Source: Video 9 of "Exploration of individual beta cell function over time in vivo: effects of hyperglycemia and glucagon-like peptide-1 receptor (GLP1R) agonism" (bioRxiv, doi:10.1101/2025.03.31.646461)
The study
The authors graft mouse pancreatic islets into the anterior chamber of the eye of host mice and film calcium in individual beta cells of the living, anaesthetised animal over several days, comparing normal hosts with two models of type 2 diabetes.

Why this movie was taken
It is the first session (day 0, 21 weeks after grafting) for a Gck KI/+ host on regular chow; one glucokinase allele is disrupted, giving mild hyperglycaemia. The donor islet itself is not Gck mutant. Its beta cells express the calcium sensor GCaMP6f (green, brighter when calcium rises). PA-mCherry (magenta), delivered by adenovirus and spontaneously fluorescent in scattered cells, provides landmarks for finding the same plane again. Dark areas in the islet include blood vessels, according to the paper. Single panel, one confocal plane, 20x lens; 2D acquisition is stated as 3 frames/s, and blurred frames may have been removed. The printed clock runs from 0 to 699.30 s (about 11.7 min). Scale bar 25 µm.

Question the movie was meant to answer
How does beta-cell calcium behave over time and across the islet plane in a Gck KI/+ host?

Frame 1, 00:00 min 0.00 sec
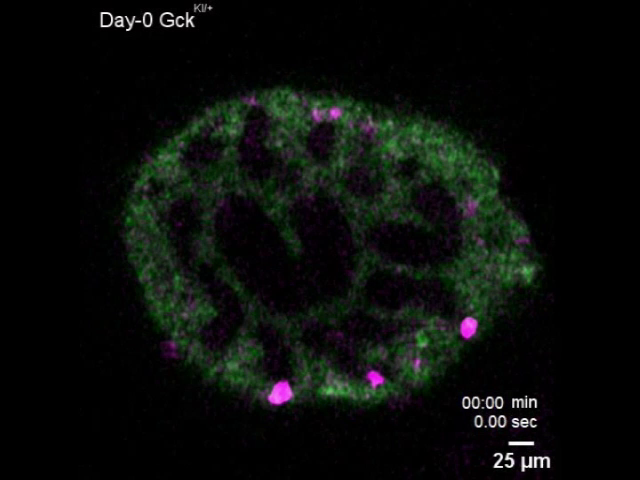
The beta cells of this grafted islet, roughly 400 by 300 µm in this plane, form a thick outer mantle and thin cords between dark spaces, many of which are probably the vessels that bring them the host's glucose and carry insulin away. In a beta cell, glucokinase sets the rate of glucose metabolism; rising ATP/ADP closes K-ATP channels, the membrane depolarises, voltage-gated calcium channels open, and the calcium that enters triggers insulin release. In other islet work, gap junctions of connexin 36 pass this depolarisation between neighbours, so calcium rises can spread as waves or pulses. Here the donor cells have normal glucokinase and the host does not, so the movie probes how healthy beta cells behave in a mildly hyperglycaemic circulation.

At this moment the islet looks to be between calcium rises: GCaMP6f is dim and fairly even across the mantle and cords, with no region standing out as strongly active. Slightly brighter patches along the lower edge and at one lateral tip could be cells with higher calcium, or simply more sensor or denser tissue; one frame cannot separate these. The few intense PA-mCherry cells, mostly near the periphery, are landmarks and say nothing about calcium.

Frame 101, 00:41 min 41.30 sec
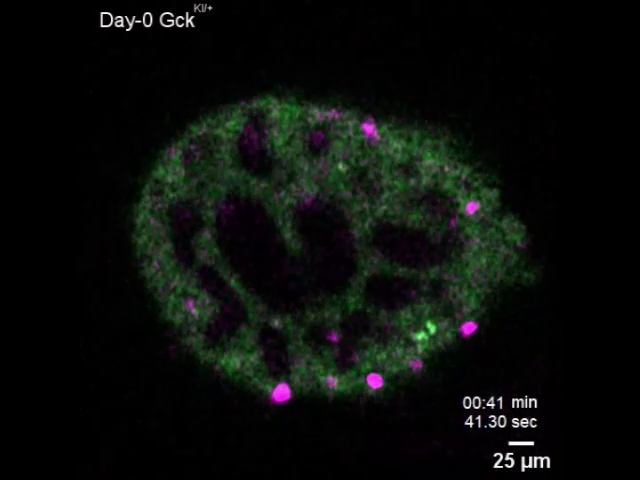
Most of the islet stays quiet for these 41 s: GCaMP6f remains low and even through the mantle and cords, with no wave or shared pulse. The coupled beta cells are probably held below the threshold for calcium entry, or in the silent phase of a slow oscillation; in other islet work such cycles last minutes, so this stretch cannot decide.

The exception is a cluster about 30 by 25 µm, made of two neighbouring patches and perhaps two or three cells, inside the lower margin near a PA-mCherry cell. It was faintly visible at the start, is clear by 7 s and stays bright without recruiting its neighbours. Lasting calcium elevation in poorly coupled or stressed cells would fit, but so would high sensor content or autofluorescence.

The plane shifted in the first 7 s, bringing other PA-mCherry cells into view, so the fading of the earlier bright patches at the lower edge and tip should not be read as falling calcium.

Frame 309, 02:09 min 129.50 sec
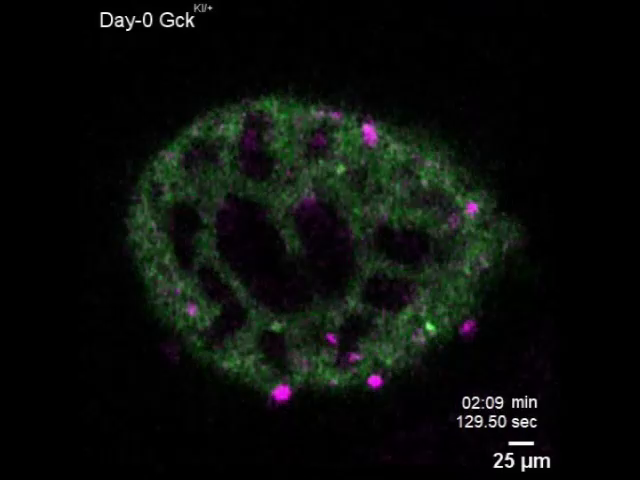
The beta cells as a whole remain quiet past two minutes: GCaMP6f stays low across the mantle and cords, with no wave, shared pulse or local rim flare in moments about 1.3 s apart. Fast oscillations are therefore unlikely to have been missed, and the coupled network is more likely below threshold or in a long silent phase. Host glucose is not shown, so hyperglycaemia at this moment cannot be assumed to be driving the cells.

The plane makes one brief, large excursion in depth near 80 s, to a smaller section with other PA-mCherry cells. The rim stays dim there too, so the margin is quiet at more than one level of the islet.

The bright cluster near the lower margin persists, appearing as paired spots or mainly one. Those changes recur as vessel-like spaces change outline and PA-mCherry landmarks brighten or fade, so movement of the living eye explains them better than calcium oscillation. This persistence without recruitment strengthens the case for a fixed source, such as autofluorescence or high sensor content, but sustained high calcium in isolated cells remains possible.

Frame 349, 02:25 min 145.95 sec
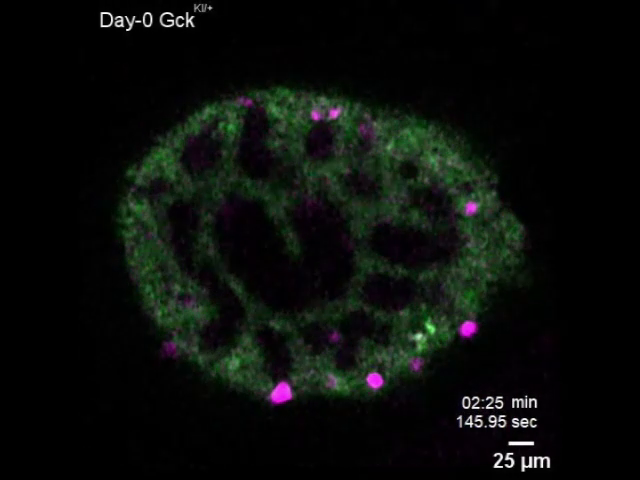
The beta cells stay in the quiet state. GCaMP6f remains low across mantle and cords in moments about 1.3 s apart, so a shared pulse lasting more than a few seconds would have shown. This makes missed fast oscillations unlikely over this stretch, though a long silent phase still cannot be told from a network held below threshold.

What changes is the level of the islet being viewed. Between about 134 and 146 s, one PA-mCherry cell at the upper margin fades as a neighbouring pair appears, and the dark spaces toward the narrow tip enlarge. Vessel dilation alone would not exchange landmark cells, so movement in depth fits better.

The bright cluster near the lower margin now shows two main patches, each about 12 to 15 µm across. One of them looks pale for single moments and not in the next, and on average its balance between the two channels matches that of the surrounding tissue. That gives no special support to autofluorescent material such as lipofuscin; high sensor content or lasting high calcium in one or two cells remain equally possible.

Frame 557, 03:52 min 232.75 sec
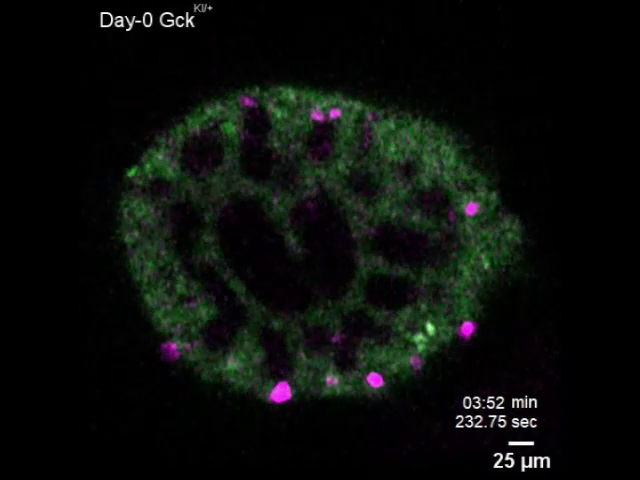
Small groups of peripheral beta cells begin to fire local calcium pulses, while the interior cords stay low. GCaMP6f brightens along roughly 40 µm of upper rim beside the PA-mCherry pair from 169 to 175 s, with landmarks steady, and is at baseline by 177 s. Upper-rim cells brighten again near 190 s, together with a patch at the tip, and from 194 to 200 s, together with a single round cell at the lower left. The widest bout runs from 212 to 222 s: the upper rim peaks near 214 s, then cells on the flank, tip and upper-left rim and the same lower-left cell are bright at 218 to 222 s. All are dim by 225 s.

The plane moves in depth from 189 to 225 s, so extents are uncertain. Depth alone is a poor explanation, however: a similar level was in view during the first two minutes with a dim rim, and the upper-margin PA-mCherry cell, visible then with little GCaMP6f signal, is now about twice as bright in that channel.

The lower-margin cluster is lost at 190 s and returns with the level. A small left-margin spot tracks depth and is too ambiguous to call active.

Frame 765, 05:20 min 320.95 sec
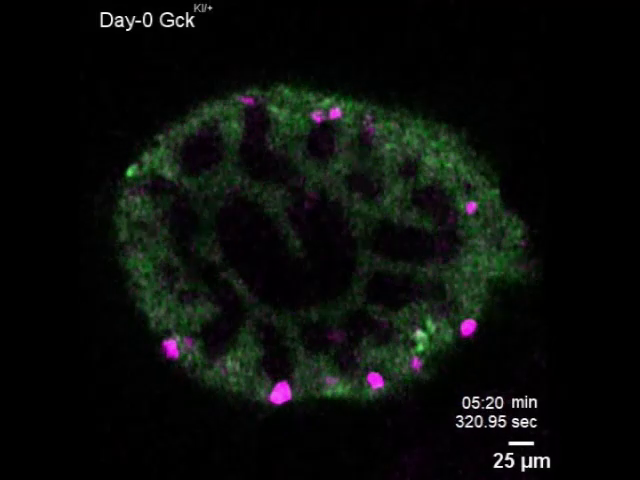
A group of beta cells at the upper margin fires repeated local calcium pulses, while the rest of the islet stays mostly quiet. GCaMP6f flares from about 239 to 250 s, starting in a short stretch of rim beside the PA-mCherry pair and extending over roughly 5 s away from the tip until about 150 µm of rim is bright. A patch at the tip brightens briefly near 240 s, during a small depth shift. The same upper-margin stretch fires again at 273 to 278 s and 304 to 308 s, each time over only 50 to 60 µm, with a weak extension into the adjoining mantle in the last. The pair stays in place, so calcium entry fits better than movement in depth.

With the peak near 214 s, the pulses come about 30 s apart, so this local group has a real slow rhythm. The shrinking extent suggests that recruitment varies from pulse to pulse, probably because neighbours are weakly coupled or below threshold. In other grafted islets, rises that fail to cross the islet are a recognised class of activity (PMC8397709).

The lower-margin cluster and the left-margin spot do not follow these pulses, as expected for separate, steadier sources.

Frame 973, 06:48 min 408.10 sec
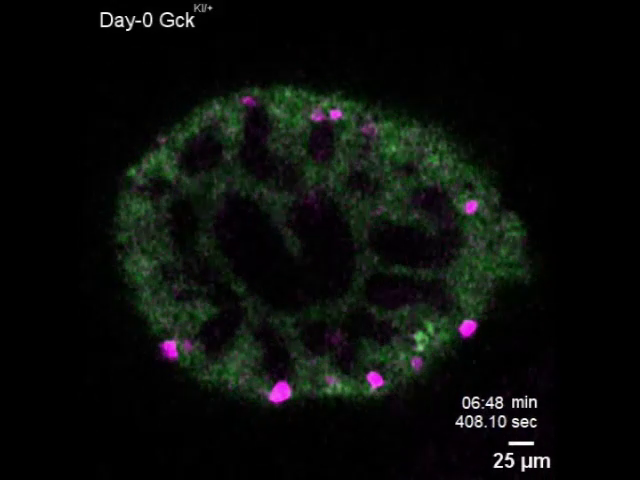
The upper-margin beta cells fire once more and then pause, while a second group further along the upper-left rim becomes active on its own. GCaMP6f flares along about 50 µm of rim beside the steady PA-mCherry pair from 334 to 339 s, about 30 s after the previous pulse, so the local rhythm has held for five pulses. This stretch then stays at baseline to 408 s.

The upper-left rim brightens faintly in one or a few cells at 326 to 331 s, at 341 to 348 s and at 383 to 389 s, the last time followed within a few seconds by a spot nearer the top of the islet. A small patch at the tip brightens near 347 to 350 s, with a slight dimming of its landmark cell, so a small depth change is not excluded there. These groups are not in step with the upper margin, so coupling between them is probably too weak to carry a pulse across. The pause beside the pair could mean those cells have slipped below threshold.

The interior cords stay quiet. The lower-margin cluster persists. The left-margin spot fades by 408 s as landmarks shift, which fits movement in depth better than falling calcium.

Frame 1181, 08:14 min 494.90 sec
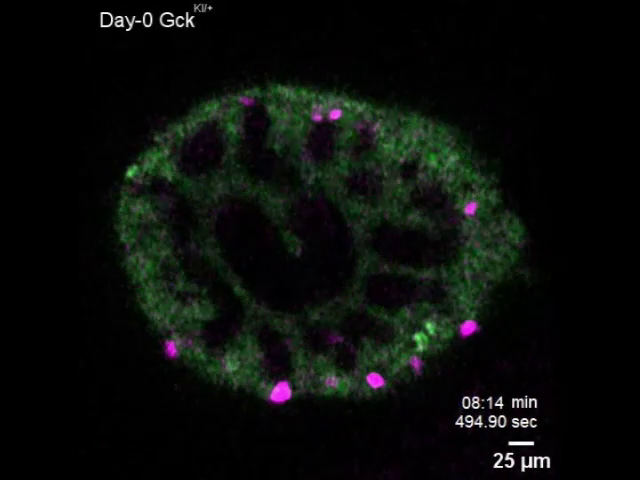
The peripheral beta cells fire only weak, scattered pulses here, and the upper-margin rhythm does not resume on time. A few left-margin cells brighten faintly at 412 to 417 s and upper-left rim cells at 428 to 434 s, with landmarks steady. The stretch beside the PA-mCherry pair stays quiet until about 476 s, more than two minutes after its last pulse.

From 476 to 490 s GCaMP6f then rises along the upper margin, first beside the pair near 481 s, and a few seconds later further along the rim away from the tip. The plane also moves: the neighbouring PA-mCherry cell brightens, landmarks at the lower left and lower right fade, and the lower-margin cluster loses a spot. Compared with other moments at a similar level the rim is still brighter than usual, and the bright stretch shifts along the margin, so a weak calcium pulse that spreads a short way is likely, although its size is uncertain. It is gone by 495 s.

The wider network still shows no shared rise in calcium. The left-margin spot disappears and returns with depth, which fits a persistent source at one level better than independent firing.

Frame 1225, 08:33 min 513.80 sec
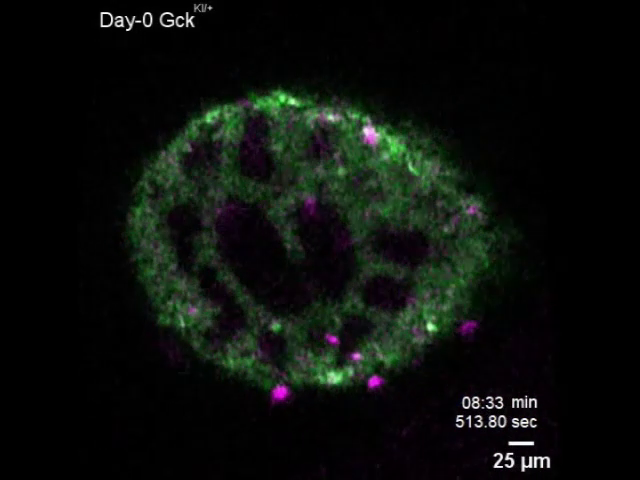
Peripheral beta cells are probably beginning a wider calcium rise at 514 s, just as the plane changes level. They show no shared rise up to 511 s. The plane first drifts to a wider section from about 502 to 510 s, with larger vessel-like spaces, returns by 511 s, and then passes to a smaller section with narrower spaces, where the PA-mCherry pair weakens and other landmark cells appear. This is what moving toward one cap of the islet would do, probably as the eye or animal moves.

GCaMP6f is faint along the upper rim at 512 to 513 s and distinctly brighter by 514 s, with a second bright patch at the lower edge. Similar levels were in view near 80 s and from 122 to 134 s, and both places were dim then, so the brightness is not simply a property of depth. The upper-margin PA-mCherry cell, which had little GCaMP6f signal when in view early on, is now bright in that channel as well, so its double signal fits calcium rising in a labelled beta cell.

The lower-margin cluster shrinks to one spot and the left-margin spot disappears, again fitting depth-bound sources.

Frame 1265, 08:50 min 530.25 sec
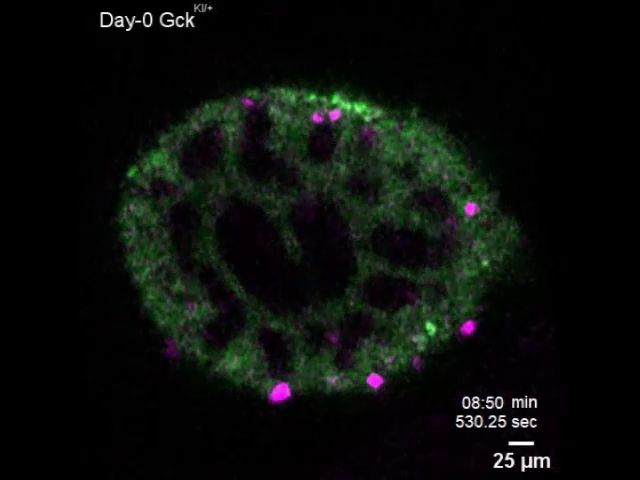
Peripheral beta cells go through a real, wider calcium rise, while the interior cords stay at their usual low level. GCaMP6f is already bright along the upper and upper-left rim and the lower edge at 514 to 515 s, reaches along the flank toward the narrow tip by 516 to 518 s, and is strongest on the left margin at 519 s. It weakens by 523 s and is near baseline by 525 s. Over these seconds the landmark cells and vessel-like spaces stay nearly the same, so the ordered brightening and fading cannot be blamed on depth. Up to about half of the margin is active at the peak.

The left margin comes last, between two parts of the rim that rose first, as if fronts from above and below met there. Depolarisation passing through gap junctions along the rim would do this, although separate groups firing close together could look similar.

By 530 s the PA-mCherry pair and wider section have returned, and about 50 µm of upper rim beside the pair brightens again from 528 s, with the rest of the margin quiet. This is probably another local pulse of the group seen earlier. The lower-margin cluster regains extent with depth, as before.

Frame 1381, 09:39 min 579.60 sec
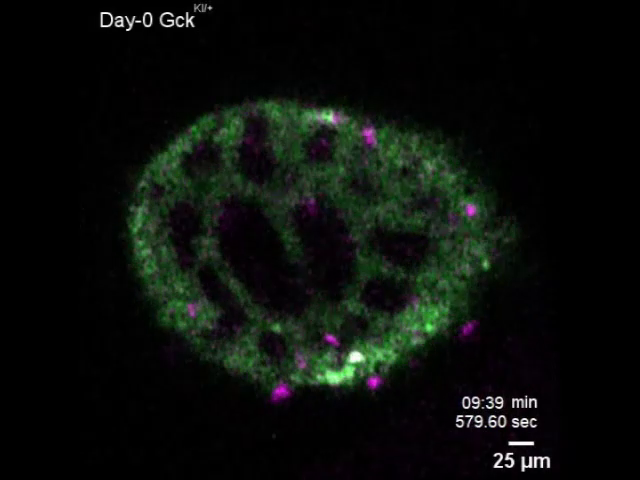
The upper-margin beta cells fire their clearest calcium pulse so far, while the interior cords stay quiet. The pulse under way at 530 s ends by about 539 s and the rim is at baseline until 550 s. GCaMP6f then rises beside the PA-mCherry pair, with weaker patches on the flank, upper-left rim and, briefly, the lower edge. By 555 s about 200 µm of rim is bright, reaching toward the tip. It shrinks to a shorter stretch by 563 s and is at baseline by 571 s, so the pulse lasts about 14 s. The pair and vessel-like spaces hold nearly steady, so calcium fits best. The confinement suggests a coupled, more excitable peripheral group that fails to recruit deeper cells, though why is unclear.

From about 575 s a different group fires: cells along the lower edge and the lower flank brighten while the upper rim stays dim, and they are still bright at 580 s. The smaller section is in view by then, but the same edge was dim at similar levels in the first two minutes, so a calcium rise is likely. One intense spot there belongs to a PA-mCherry cell whose GCaMP6f signal is far higher than when that level was in view before.

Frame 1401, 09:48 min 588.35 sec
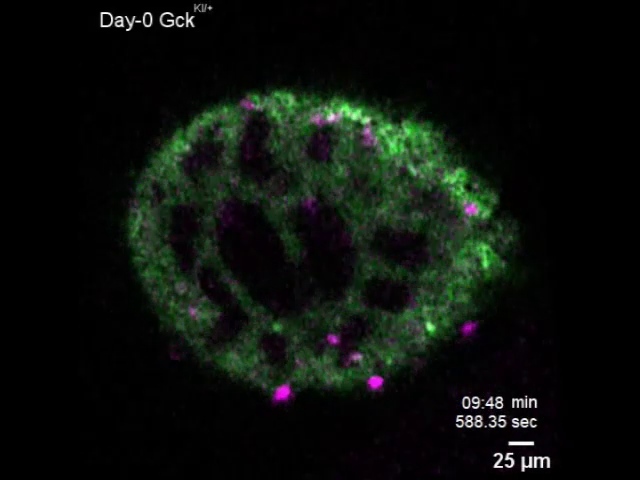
Calcium rises in turn around the islet's peripheral beta cells: the lower edge, active since about 575 s, then the left margin, upper rim, flank above the tip and tip. GCaMP6f at the lower edge fades from 580 s and is at baseline by 582 to 583 s. The left margin brightens at 581 s and peaks near 583 s, the upper and upper-left rim are bright by 582 to 583 s, the flank by 584 s, and cells on the tip's other side by 586 to 587 s. The stretch from left margin to flank, about 420 µm of rim, is covered in roughly 3 s. One front would need about 140 µm/s, near the upper end of usual speeds in mouse islet slices (median 89, middle half 54 to 139 µm/s; PMC3855743). Rim beside the PA-mCherry pair lights within about 1 s of the left margin, however, which is faster than that, so several starting sites are likely.

The plane moves at 582 s, but landmarks largely match before and after, so depth alone does not explain the order. Many active cells appear as rings, as expected if cytosolic sensor is excluded from nuclei. The rise reaches some tens of µm into the mantle near the flank, but interior cords stay low, so this shell still fails to recruit the core.

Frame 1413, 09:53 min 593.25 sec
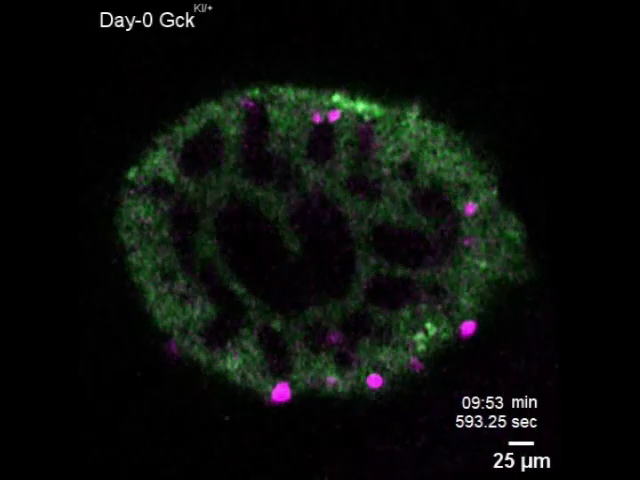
The calcium rise is ending in most of the peripheral beta cells, while a short stretch of upper rim stays active. GCaMP6f around the tip is mostly down by 590 s, and the flank above the tip dims gradually from 589 to 592 s. The rim segment of about 50 µm beside the PA-mCherry pair stays bright, looks strongest at 592 s and weakens slightly by 593 s. The pair returns with the wider section by 589 s, so the first drop is partly depth; the later fading happens with the pair steady, so it probably reflects repolarisation, closing calcium channels, and pumps clearing calcium.

The lingering segment is where earlier local flares occurred. Its cells may stay depolarised longer than their neighbours or be firing a separate pulse; the level change between 588 and 589 s leaves this open. Interior cords remain low. The lower-margin cluster and left-margin spot return with this level, again as depth-bound sources.

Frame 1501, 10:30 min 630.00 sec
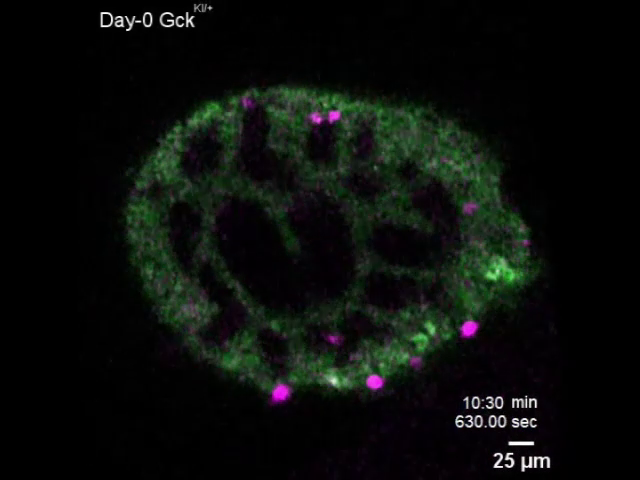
The calcium rise in the upper-margin beta cells finishes by about 600 s and does not return, and a group of cells at the base of the tip fires on its own instead. GCaMP6f brightens there from 604 to 608 s, is quiet from 610 to 624 s, and is bright again in the same place from 624 to 630 s. Several cells appear as rings around darker centres, as expected of beta cells with cytosolic sensor. These are probably two pulses about 22 s apart, each lasting roughly 4 to 7 s, and the tip fires without the upper rim, so coupling between the groups may be only intermittent.

The PA-mCherry cell nearest the tip is at intermediate brightness during both flares, so a change of level is not excluded. However, the tip stayed dim from 502 to 510 s, when the plane was also in a wide section and this cell was faint, which makes calcium the better reading.

A patch at the lower edge brightens for 1 to 2 s near 612 s during a depth shift, and by 630 s both the lower edge and a few upper-left rim cells are slightly brighter, too weakly to call a wide rise. Interior cords stay low throughout.

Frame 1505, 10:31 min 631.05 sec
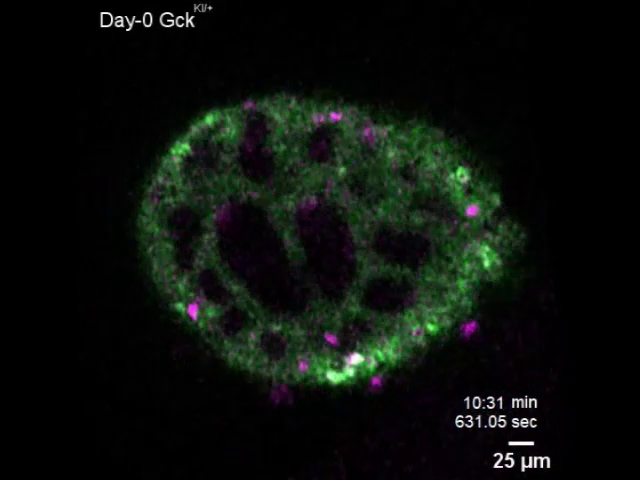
The peripheral beta cells are seen at a different level of the islet after only 1 s, so the sudden change cannot all be new calcium entry. The section becomes smaller, its vessel-like spaces narrow, the outer lower PA-mCherry cells dim and others appear at the lower left and upper margin, which fits movement of the eye or animal in depth.

At this level GCaMP6f is strong along the lower edge, as it was from 575 to 580 s. That edge fell to baseline soon afterwards in a similar section, and was dim at similar levels early in the movie, so a calcium rise in these cells is likely. It had begun faintly by 630 s, before the level changed. The intense spot in both channels is probably a PA-mCherry-labelled beta cell with high calcium, since its GCaMP6f signal was much lower when seen early on.

Cells at the base of the tip stay bright, though weaker and slightly inward, so their pulse may be continuing. A ring-shaped cell on the flank above stands out, and small spots on the upper-left rim, already rising at 630 s, are brighter. One moment cannot show spread. Interior cords remain comparatively low.

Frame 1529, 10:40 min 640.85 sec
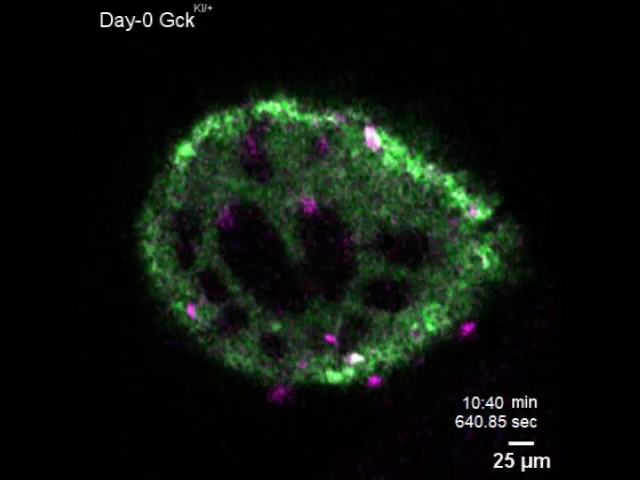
The peripheral beta cells go through another wide calcium rise, which moves from the lower side of the islet to the left margin and upper rim. GCaMP6f first strengthens along the lower edge and up the lower flank toward the tip by 633 to 635 s. That flank weakens by 636 s as the left margin brightens. By 638 s the left margin, upper rim and flank above the tip are all active, and by 641 s the left margin is fading while about 140 µm of that flank is at its brightest.

Moments at 633 and 640 s have closely matching landmarks and vessel-like spaces, so depth alone cannot explain the shift. The sequence resembles the one that began at the lower edge at about 575 s, some 55 s earlier, and both times the left margin follows the lower edge by about 6 s, which strengthens the case for repeated spread through a coupled shell. However, cells near the tip and upper-left rim were already bright at 631 s, so several starting sites, with fronts meeting, are possible. The interior cords again fail to join.

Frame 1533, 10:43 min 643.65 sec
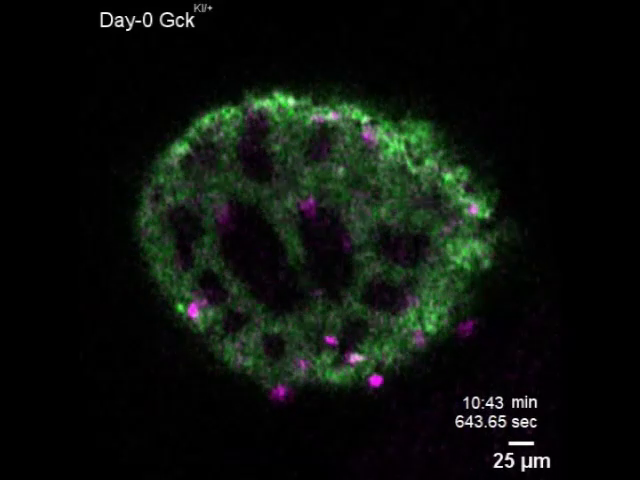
The calcium rise is probably moving on to the tip while it wanes along the upper-left rim and lower edge. The flank above the tip loses its sharp, intense band by 643 s, but its cells stay moderately bright across a broader strip, some as rings. By 644 s a diffuse patch of GCaMP6f has strengthened on the tip's other side and into the lower flank, which resembles the late stage of the 580 to 587 s wave. The lower flank was also bright at 633 to 635 s, so some of its cells may be firing again, or different cells may now be in view.

Movement in depth contributes. The upper-margin cell that signalled in both channels loses much of its GCaMP6f-channel signal, and the outer lower PA-mCherry cells dim at 643 s and recover by 644 s. The softer band is therefore not clear proof of calcium clearance. The mantle looks slightly brighter and patchier inward, but partly in both channels, so this is weak evidence that the core has joined.

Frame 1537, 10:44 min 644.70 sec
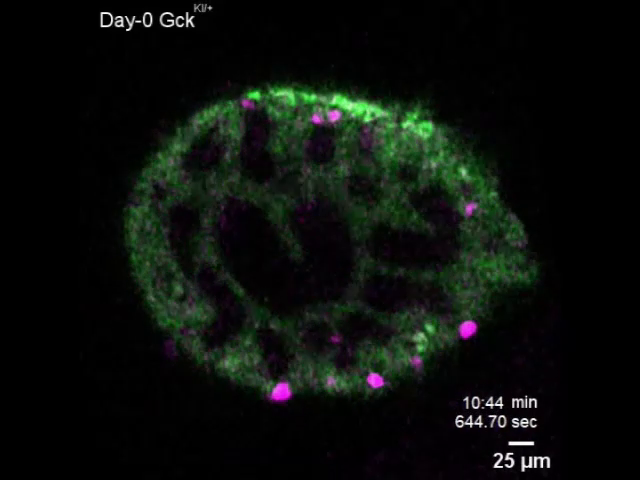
Peripheral beta cells along the upper margin are probably still in their calcium rise, seen now at the deeper or shallower level where the islet is wider. Within about 1 s the PA-mCherry pair returns, the outer lower landmarks brighten and the vessel-like spaces enlarge, so much of the apparent change comes from movement in depth rather than calcium entering or leaving cells.

At this level GCaMP6f is intense along about 140 µm of rim beside the pair, with a ring-shaped cell further toward the tip. The same rim was at baseline at this level at 546 and 600 s, so its brightness is not fixed by depth. A bright rim segment also outlasted the wide rise that began at 575 s, which suggests these cells join the wider rise and stay active late, or fire again. The upper-left rim, by contrast, is now much weaker than at 641 s, consistent with its rise already waning.

The dimmer flank and tip cannot be timed across this shift. The lower-margin cluster reappears with depth, and the interior cords remain low, weakening the hint that the core had joined.

